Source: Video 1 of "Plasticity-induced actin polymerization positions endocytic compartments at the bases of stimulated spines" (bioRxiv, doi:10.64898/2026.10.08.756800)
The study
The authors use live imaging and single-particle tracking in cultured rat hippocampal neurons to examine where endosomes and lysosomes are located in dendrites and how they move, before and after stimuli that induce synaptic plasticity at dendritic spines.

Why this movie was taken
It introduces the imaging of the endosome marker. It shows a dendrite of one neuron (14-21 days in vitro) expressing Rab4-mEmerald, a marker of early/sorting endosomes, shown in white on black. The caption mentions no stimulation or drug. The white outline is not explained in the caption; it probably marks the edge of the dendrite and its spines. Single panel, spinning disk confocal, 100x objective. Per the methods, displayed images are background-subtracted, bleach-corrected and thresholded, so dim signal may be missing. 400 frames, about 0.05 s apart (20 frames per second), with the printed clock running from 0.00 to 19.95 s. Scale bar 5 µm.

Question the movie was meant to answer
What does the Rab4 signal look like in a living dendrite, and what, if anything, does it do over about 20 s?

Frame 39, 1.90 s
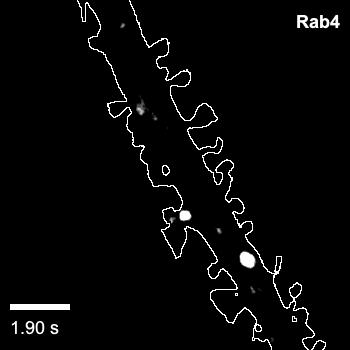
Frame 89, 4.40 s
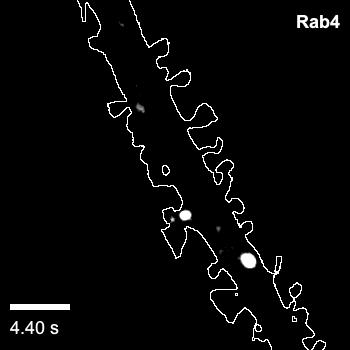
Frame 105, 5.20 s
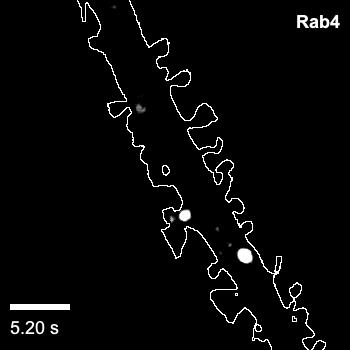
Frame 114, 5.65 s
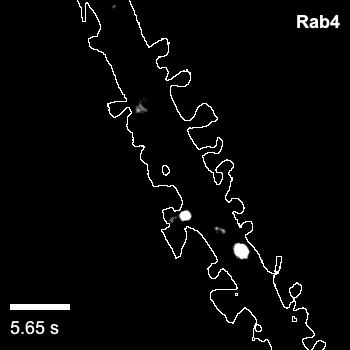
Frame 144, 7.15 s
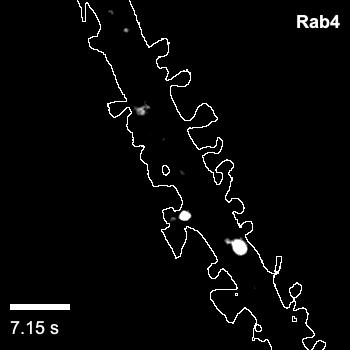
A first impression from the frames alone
Small Rab4 signals meet a large endosome at one pole and a signal then leaves from the opposite pole, seen up to three times. Seen: a small signal joins the front of the largest endosome at 7.15-7.40 s, a bulge shifts along its flank, and a punctum leaves the back by 7.95 s. At 19.15-19.30 s a runner merges with one side of the protrusion-base endosome, and a punctum lies on the far side by 19.95 s. A weaker case is at 1.9-2.85 s: a small endosome fades behind the largest one, which bulges at the back and then shows a nub in front. Repetition in two different bodies suggests a recurring process. Inference: the small carrier may slide past on the same microtubule, or may fuse briefly with exit at the opposite pole. Saturation hides the middle step.

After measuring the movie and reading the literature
Small endosomes skirt bigger ones in dendrites
In one living dendrite, all three small Rab4 signals that met a large endosome and showed up on another side of it could be followed around its rim, most clearly in one, which looks like ordinary passing; whether any membrane briefly fused could not be tested.

The decisive test, whether membranes join, cannot be run here: the movies have one colour, the bodies are clipped, and no unsaturated originals were available. What can be asked is where the small signal goes.

The first reader saw small Rab4 signals meet a large endosome and leave from the opposite pole, up to three times. All three encounters are real, but entry and exit lie only about 100-123 degrees apart, and one signal parks rather than leaving. With each body registered and its own shape subtracted, 3 of 3 signals move round the rim. The evidence is strong for the event at 7.40-7.90 s (11 of 11 frames above the null maximum), good for 19.15-19.50 s (7 of 8), and weak for 2.35-2.65 s (4 of 7, after the carrier had been out of sight for about seven frames). Rim speeds are 2.3-3.8 um/s. Linear fits are good only after one frame was dropped in the weak case and one replaced in the strong one.

In Video 6, a mock-stimulated dendrite, 6 of 8 encounters that I chose and tracked run continuously along a flank; in 4 of these a lobe or spot is visible beside the body. One pauses at a pole and one is lost over the body. Another spot stays beside a body for about 7.5 s. Video 7 after stimulation has one slow pass at 1 of 2 bodies; Video 2 after stimulation has none at 2. The count was not exhaustive or blind.

Passing beside the body is the best reading, about 75%. Signals that travel along a dendrite and get past an obstacle come out further on, with no fusion needed. Microtubules are inferred. A Rab4 patch dragged round a fused surface would look the same. Published kiss-and-run dwell steps are 4 or 7 s, but contact here was about 0.8 s in one case and over 2 s in another, so dwell time separates the readings poorly. Nubs left at one pole after two encounters suggest docking or splitting, and mobile Rab4 vesicles are reported to dock and fuse with larger Rab4 domains in these neurons.

Keyword searches of the preprint found no discussion of such encounters; Figures 1, 2 and S3 plot tracks and counts. Figure 3, S1, S8 and the S2 images were not opened. Moving cargo getting round stationary organelles is already described, mainly for axons. This is a modest dendritic example of a known kind, in two dendrites plus one slow case.

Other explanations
1. Fusion followed by a Rab4 patch or tubule drawn round the surface, about 13%. For: merged outlines and nubs. It would look the same in one colour. Against: lobes or spots beside the body in 4 of 8 Video 6 encounters.
2. Brief fusion with exit elsewhere (kiss-and-run), about 7%. For: A's parking (about 2 s), B's lingering at the pole, the Video 6 encounter hidden over the body. Against: the rim path. Published dwell times rise in 4 s (HeLa) or 7 s (C. elegans) steps; the rim passages take 0.35-0.5 s, but contact is about 0.8 s in B and over 2 s in A, in other cells and markers, so this comparison is weak.
3. An unrelated endosome entering focus, about 4%; higher for A. Carriers fade below the large body, and one appears there at about frame 140 without visible entry.
4. Drift, compression or clipping artefact, about 1%. Null frames do not reach the values in B, most of C, or 4 frames of A.
Addition, not a replacement: docking or partial splitting at the left pole, about 50%, from two events on one body near the display threshold.

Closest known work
PMC6823667 (review on crowding, 2019), opened, nearest for passing. Same: stationary organelles as obstacles that motor-driven cargo gets round. Differs: mostly axons, no Rab4 movie.
PMC2808209 (GRASP-1/Rab4, 2010), opened, nearest for marker and cell. Same: hippocampal neurons, mobile Rab4 vesicles and tubules that dock and fuse with larger Rab4 domains. Differs: passages read do not describe movement round a rim; it favours docking or fusion over pure passing.
PMC9359993 (FERARI, 2022), opened. Same: Rab vesicles meet and leave sorting endosomes. Differs: two colours, worms and HeLa, dwell steps of 4 or 7 s.
PMC4695265 (Che 2016, cargos slow down when crossing stationary organelles): attempted, not openable; known by title and citation only.
Left as new: the frame-by-frame rim path of Rab4 carriers in a dendrite, 3 of 3 encounters in Video 1 and 6 of 8 tracked in Video 6. Nothing new in mechanism.

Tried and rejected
Clipped area as a sign of added material: uninformative. Brightness before and after B: about 2000-3600 before, 1800-3000 after, SD about 700-1100, so neither gain nor loss shown. Uncorrected angle fits (R2 0.58 for A, 0.56 for B) picked noise or the nub; the corrected fits leave out or replace one frame each, which flatters them. The first area count for C masked the body itself; redone in a check. The Video 6 tracker locked onto another object in the first two frames of one encounter (57-58). My earlier wording that saturation does not hide the middle step, that carriers continue in all cases, and that trackers may swap identities was too strong or untested and is withdrawn or narrowed.

